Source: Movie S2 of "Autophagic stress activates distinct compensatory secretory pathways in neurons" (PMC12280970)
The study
The authors culture cortical neurons from wild-type mouse embryos and from mice with the kinase-hyperactivating LRRK2 G2019S mutation, in which autophagosome maturation is impaired, and ask how the mutation affects material leaving the cell.

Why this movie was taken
It is the mutant half of a pair with a control neuron (Movie S1). A live LRRK2 G2019S cortical neuron is transfected with LC3-mScarlet (shown in grey), a fluorescent tag on the autophagosome-associated protein LC3. TIRF microscopy shows mainly signal close to the cell surface facing the coverslip. One panel, 2 Hz. The caption says three minutes, but the printed clock runs from 00:00 to 04:59 min, which fits the 601 frames given in the related figure. Scale bar 5 µm. Magenta circles, if present, are author annotations. The genotype comes from the caption and file number; no label in the frames confirms it.

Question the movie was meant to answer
How does LC3 signal near the surface of a mutant neuron behave over time, and where in the cell?

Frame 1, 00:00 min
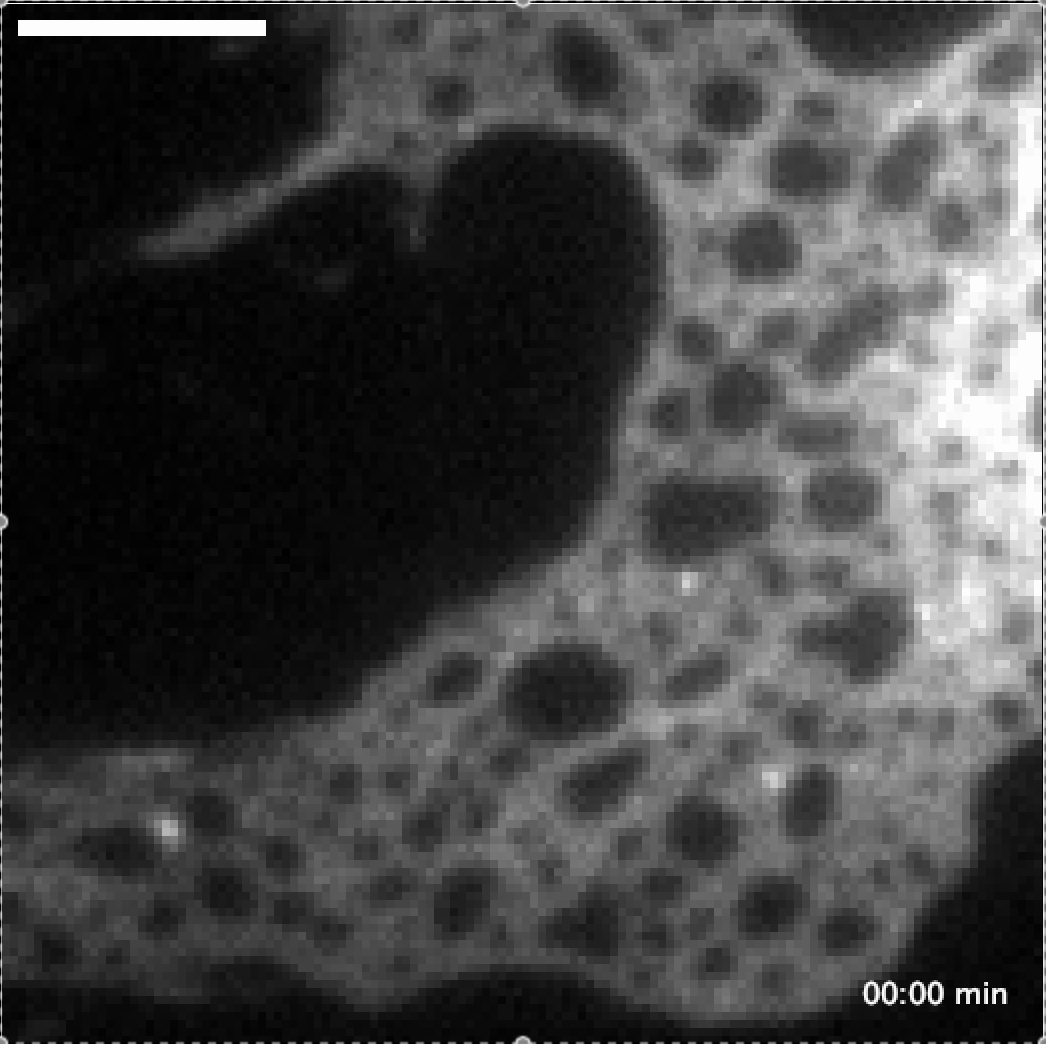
Macroautophagy is how this cortical neuron packages worn-out proteins and organelles. LC3 normally circulates in the cytosol until it is joined to lipid on a growing autophagosome membrane, so a diffuse haze reports the free pool and a compact spot reports a candidate LC3-coated organelle. In neurons, autophagosomes mature by fusing with endolysosomes while motors carry them toward the soma. Hyperactive LRRK2 G2019S over-phosphorylates Rab GTPases, and other work links this to disturbed autophagosome transport and maturation. The experiment asks whether LC3-bearing material in such a cell lingers, moves or disappears near the plasma membrane, where it might be released.

At the start, most LC3 near the surface is diffuse, filling a broad, spread part of the cell, probably the soma margin, and the processes extending from it. Only about three puncta, each roughly half a micrometre or less, stand clearly above it, two in the broad region and one in the lower process. Many rounded areas up to about 2.5 µm across lack signal; they may be vacuoles or other organelles excluding LC3, or places where the membrane lifts off the coverslip. The much brighter cytoplasm toward one edge probably reflects thicker or closer-lying cell and could hide puncta. One frame cannot show docking, transport or secretion.

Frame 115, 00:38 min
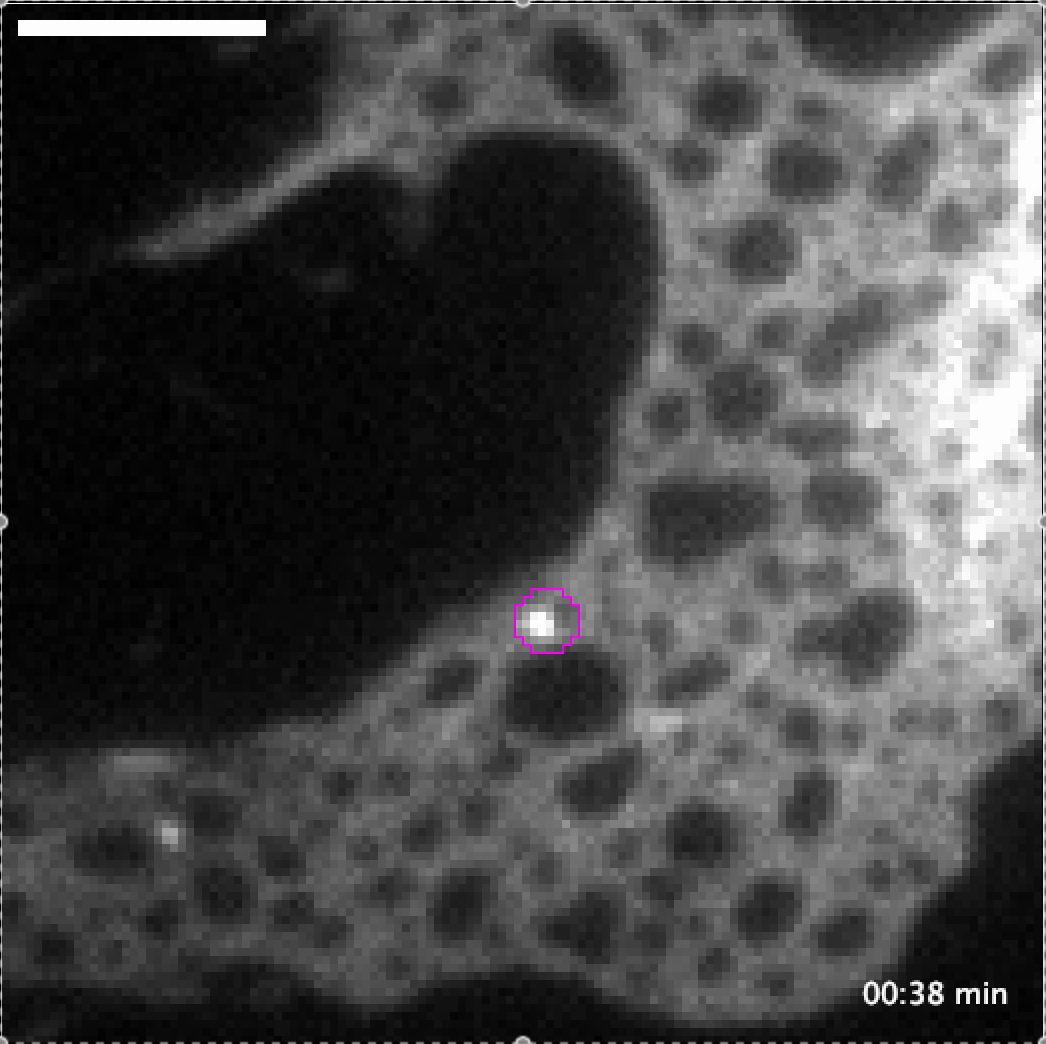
An LC3-bearing structure about 0.6 µm across has suddenly entered or lit up the zone near the membrane, between the neuron's concave margin and a large LC3-excluding area. It was absent about six seconds earlier and now outshines every other punctum; the authors circle it. Building an autophagosome usually takes minutes, so a ready-made organelle probably came down into the thin TIRF layer or was carried in sideways. Fusion with the plasma membrane could also brighten a spot, if acid in the lumen had been dimming tag held inside, though mScarlet is fairly acid-tolerant. What the spot does next, spreading, leaving or staying, will help separate these.

The other puncta behave differently: the one in the process stays nearly in place but dims, while the two in the broad region are lost from view, one within about 13 seconds and the other after 19. Retreat from the surface could explain those losses as well as release. The larger LC3-excluding areas barely move, so they are anchored structures or stable gaps in adhesion.

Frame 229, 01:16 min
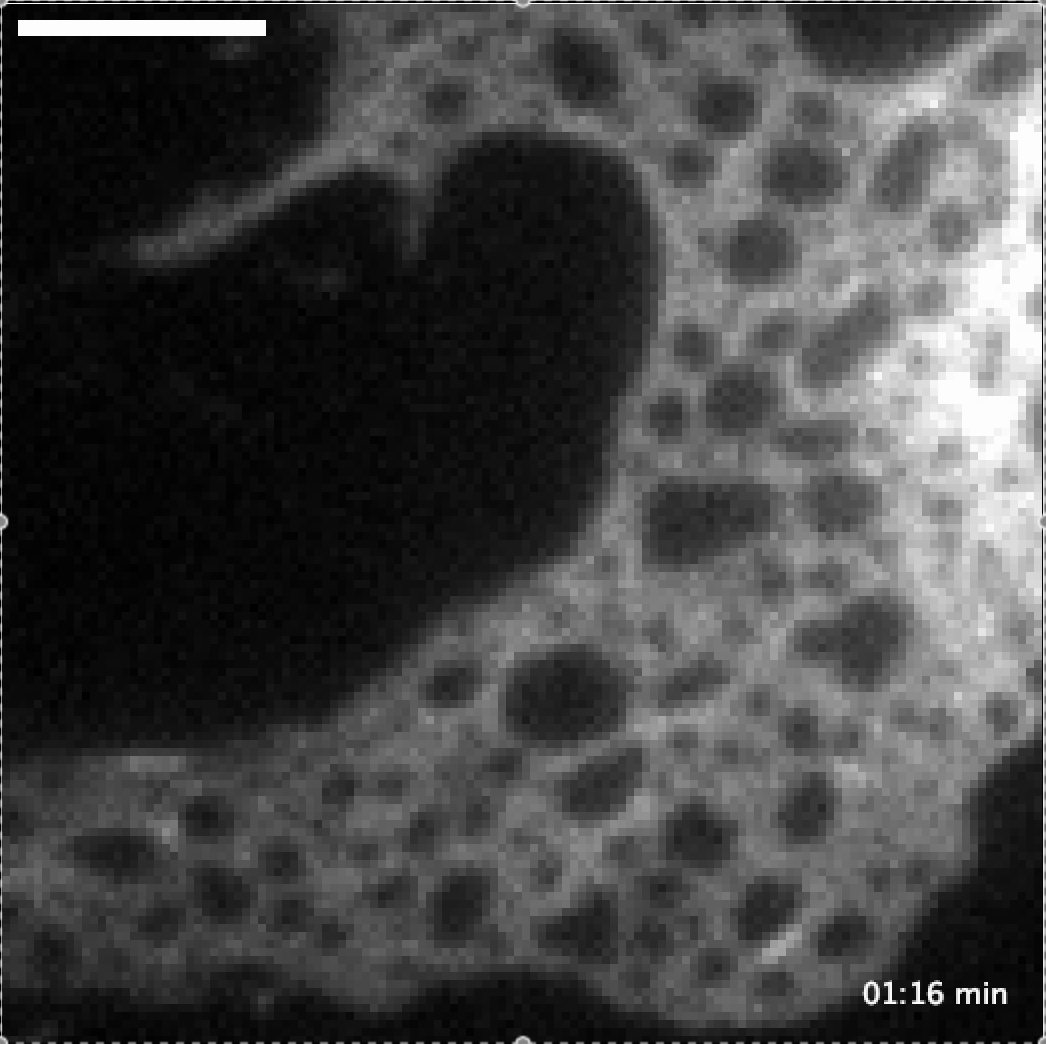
The circled LC3-bearing structure beside the concave margin proves to be a brief visitor to the cell surface: it holds its place for about seven seconds in all and is lost by 00:40, within less than a second. That is too quick for ordinary autophagosome assembly followed by degradation, and bleaching is unlikely while its surroundings keep their brightness. No halo spreads from it and no displaced spot appears, so fusion with rapid loss of tagged contents would fit, but so would a sudden drop out of the TIRF layer.

A second bright punctum behaves quite differently. At 00:55 it covers about 1.3 µm in under a second, reaches the side of the same LC3-excluding area and is gone by 00:58. Such speed needs a motor on a cytoskeletal track, so organelles in transit also cross this zone.

The punctum in the lower process stays at its site, flickering, and weakens after about 01:10. It may be a tethered organelle shifting slightly in depth. Near the lower margin an LC3 streak about 1–1.6 µm long appears by 01:07 and slides more than a micrometre along its own length and back by 01:16, between LC3-excluding areas that hold still. A mobile tubule or elongated organelle therefore fits better than squeezed cytoplasm.

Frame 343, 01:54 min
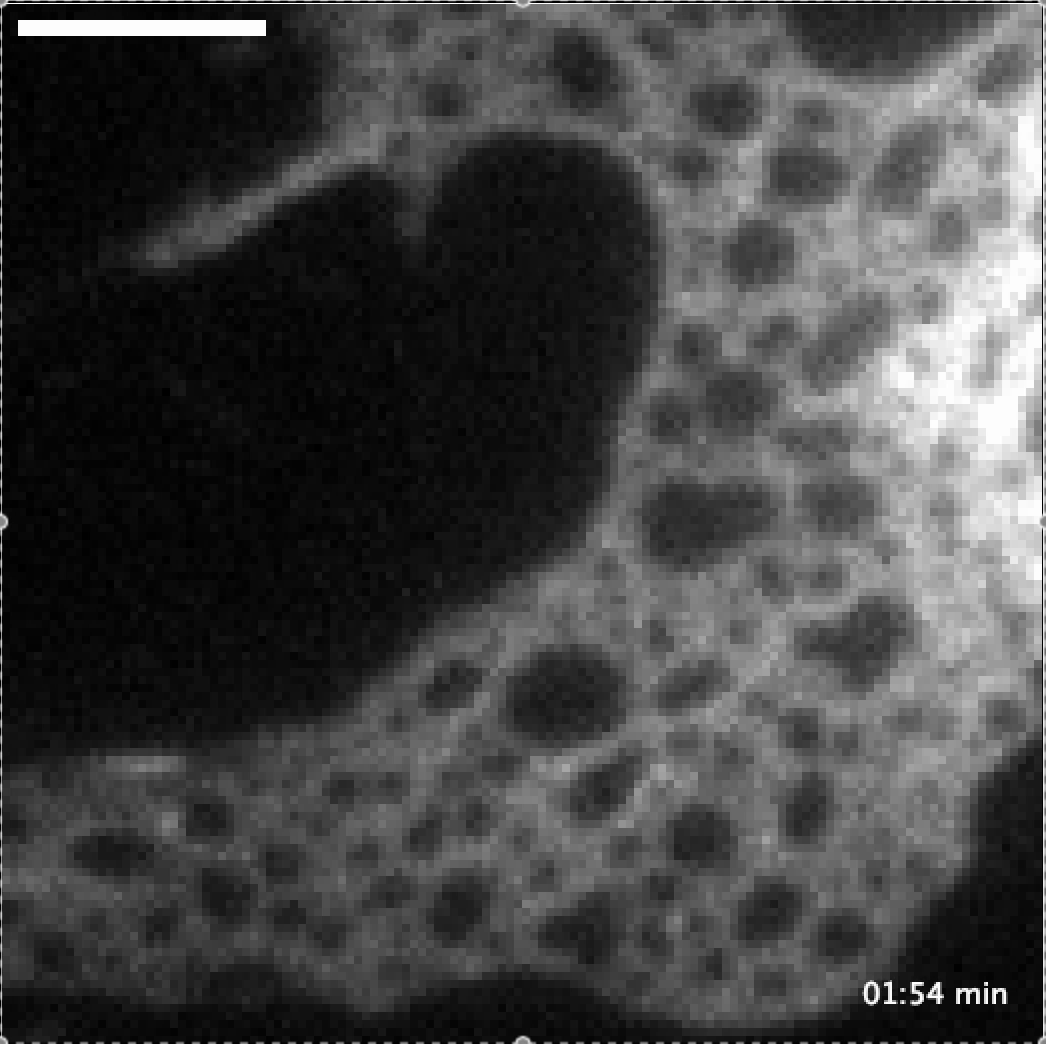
LC3-bearing structures keep visiting the surface of this neuron, and some last longer or return to the same place. One punctum sits among the LC3-excluding areas of the lower broad region from about 01:19 to 01:33, flickering almost in place. At 01:45–01:47 a much brighter spot flashes within about 0.3 µm of the same place, shifts slightly and is lost by 01:48. One organelle dipping in and out of the TIRF layer, or two using one site, would explain this; release remains possible but undemonstrated.

From about 01:26 another LC3 structure, about 0.7 µm across, lies along an elongated excluding area near the bright cytoplasm, and it is gone by 01:35. It may be held briefly against that structure before leaving.

The lower-margin LC3 streak slips out of view by 01:19–01:20, returns along the same channel between 01:29 and 01:33, and is lost by 01:35. Because the excluding areas beside it stay put, this return supports a mobile tubule or elongated organelle. The punctum in the lower process is fainter than before but still in place, so lingering and transient LC3 structures coexist in this cell.

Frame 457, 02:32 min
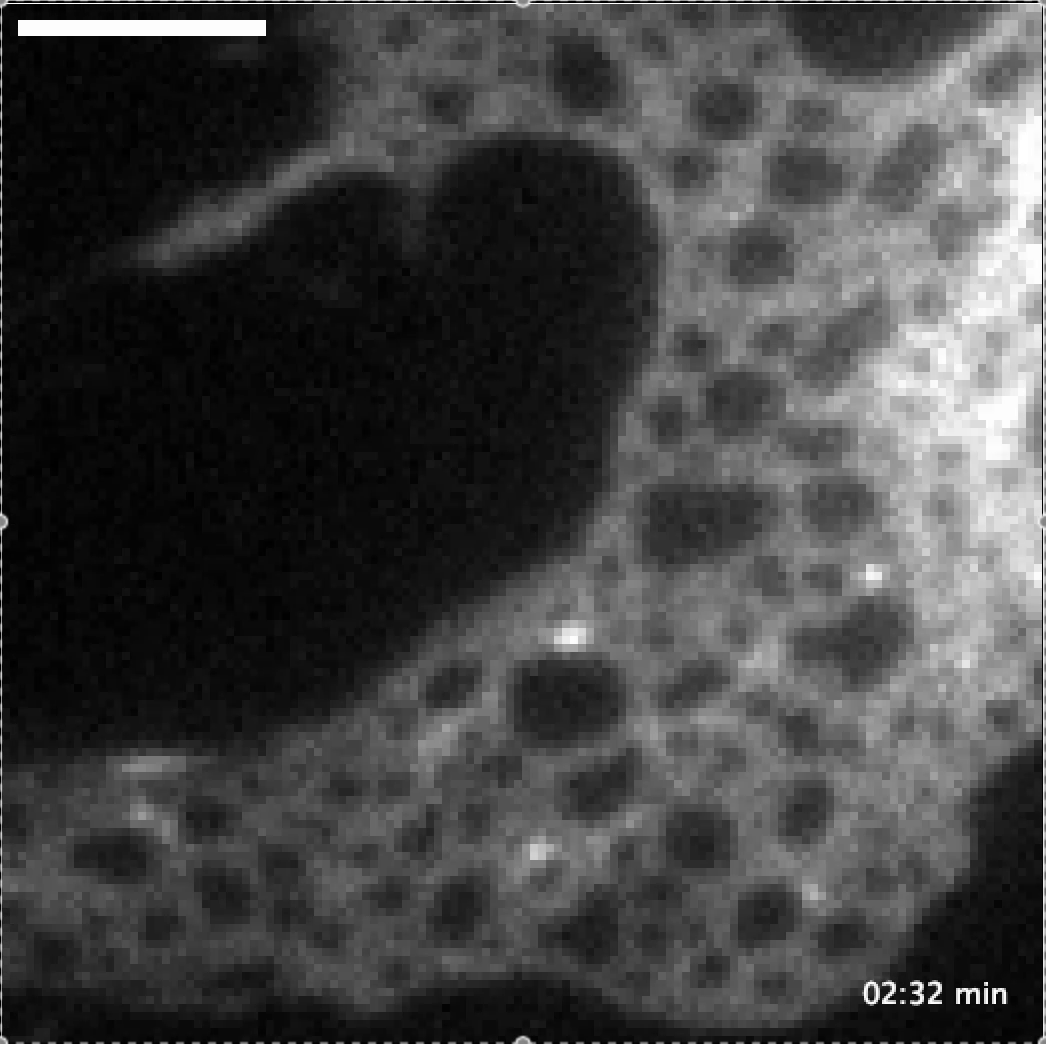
LC3-bearing organelles are now gathering near the surface, and several linger, so the earlier picture of mostly brief visits was too narrow. A punctum lights up in the lower broad region at 01:57, shifts about half a micrometre, blurs and sharpens again by 02:02, then stays bright until about 02:28 before dimming. Tethering to membrane or cortical actin could hold it there; its dimming while a neighbour stays bright argues against simple bleaching, and no spreading cloud shows release.

Near the concave margin, another organelle enters as a diffuse spot at 02:13, sharpens within about two seconds and slides almost 2 µm along the margin by 02:24, about 0.2 µm/s, to the rim of the large LC3-excluding area, where the 00:38 visitor sat. This looks like slow or interrupted transport followed by loose capture, and hints at a reused site.

A third organelle, near the lower outer margin, seems to step about a micrometre one way and back between 02:12 and 02:17, then creeps about a micrometre while fading. Reversals like these would fit opposing motors. A small upper punctum stays nearly in place from about 02:05, fades at 02:20 and flickers weakly until about 02:30.

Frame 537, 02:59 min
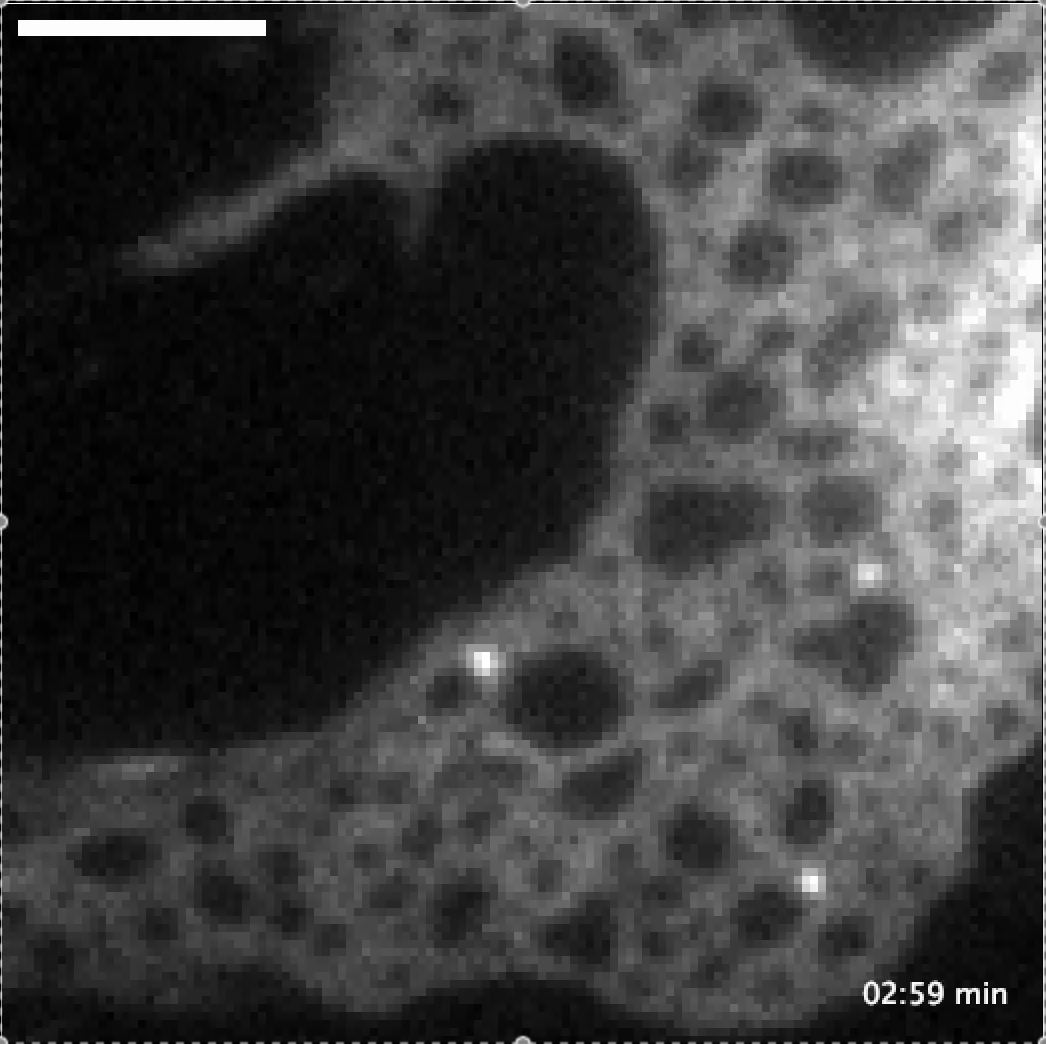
Several LC3-bearing structures are now held near the membrane for tens of seconds, and two of them end abruptly. The punctum in the lower broad region rebrightens by 02:36 after shifting about 0.6 µm, is still bright at 02:41 and has all but disappeared less than a second later, after some 45 seconds at the surface. The punctum in the lower process, there since the start, stretches briefly near 02:33 and then vanishes between two samples at 02:38. Such sudden losses would fit fusion and release, but also detachment and retreat into the cell; neither leaves a visible spreading cloud.

The organelle beside the large LC3-excluding area does not wait there. It shuttles back and forth by roughly a micrometre, then from 02:48 moves about 2 µm along the margin by 02:58, averaging 0.2 µm/s with faster steps. Motor pulls in both directions, working against loose tethering, would give this motion. Between 02:52 and 02:55 an elongated LC3 structure threads between excluding areas at about 1 µm/s, so fast transport also runs here. The organelles near the lower outer margin and the bright cytoplasm recover or brighten and stay almost fixed, so fading alone is poor evidence of release.

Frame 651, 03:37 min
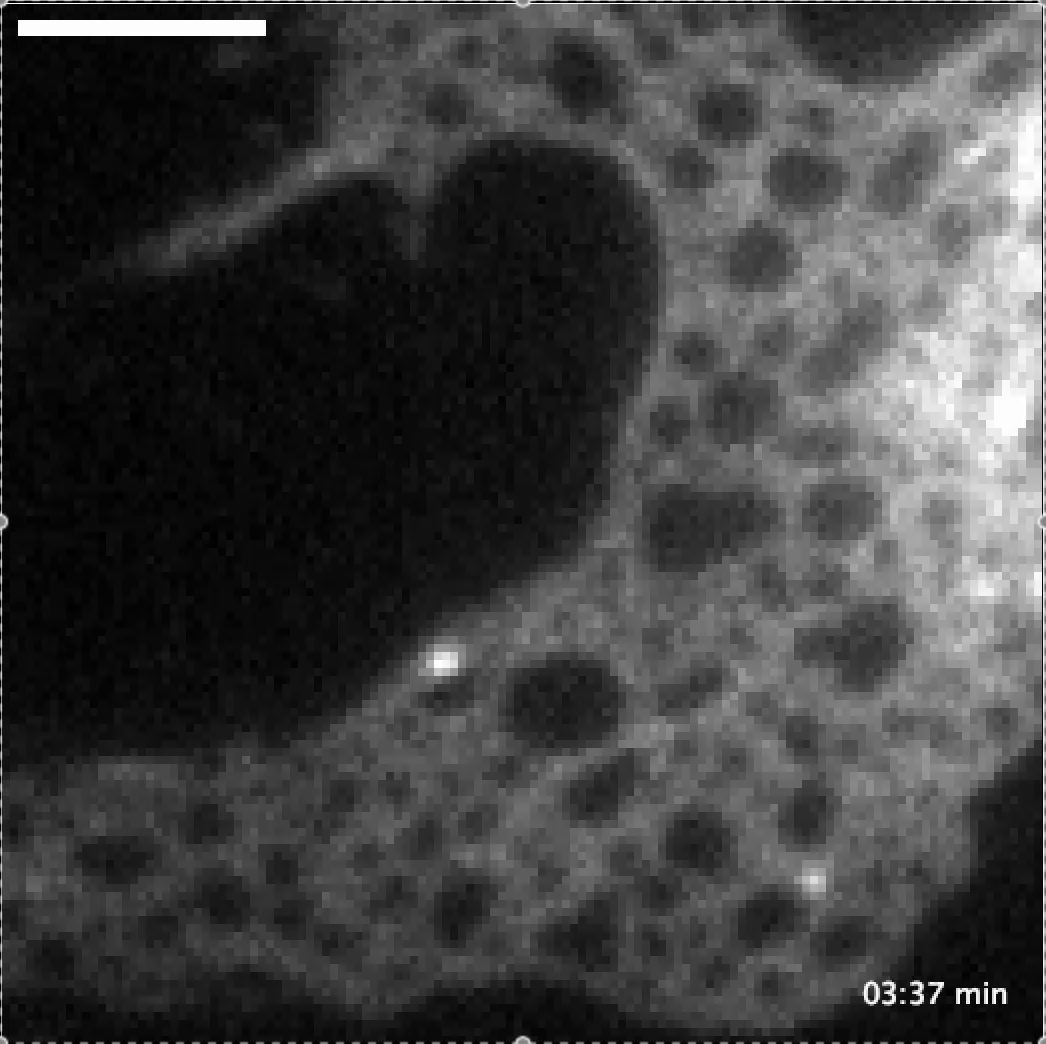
A new LC3 burst lights up near the surface of this neuron at 03:26, where the lower process joins the broad region; the authors circle it. It brightens within about two seconds at a spot where nothing stood out before, holds still, fades over about two seconds and is gone by 03:30. Fusion and release would fit, but so would an organelle dipping into the TIRF layer and out again, and its surroundings do not brighten as it fades.

The longer-lived organelles are meanwhile diverging. The one at the concave margin dims and recovers more than once between 03:03 and 03:11, shuffles by a few tenths of a micrometre, then steps about 0.7 µm along the margin between 03:32 and 03:37. Such halting motion fits loose tethering, or opposing motors, and shows that this organelle has not released all its LC3 signal. The one near the bright cytoplasm weakens over about 30 seconds almost in place and is no longer distinct by 03:37, suggesting slow retreat, gradual loss of LC3 or bleaching rather than sudden fusion. The one near the lower outer margin hardly moves but is dimmer at 03:37. Fainter spots and a short-lived streak near 03:15 come and go.

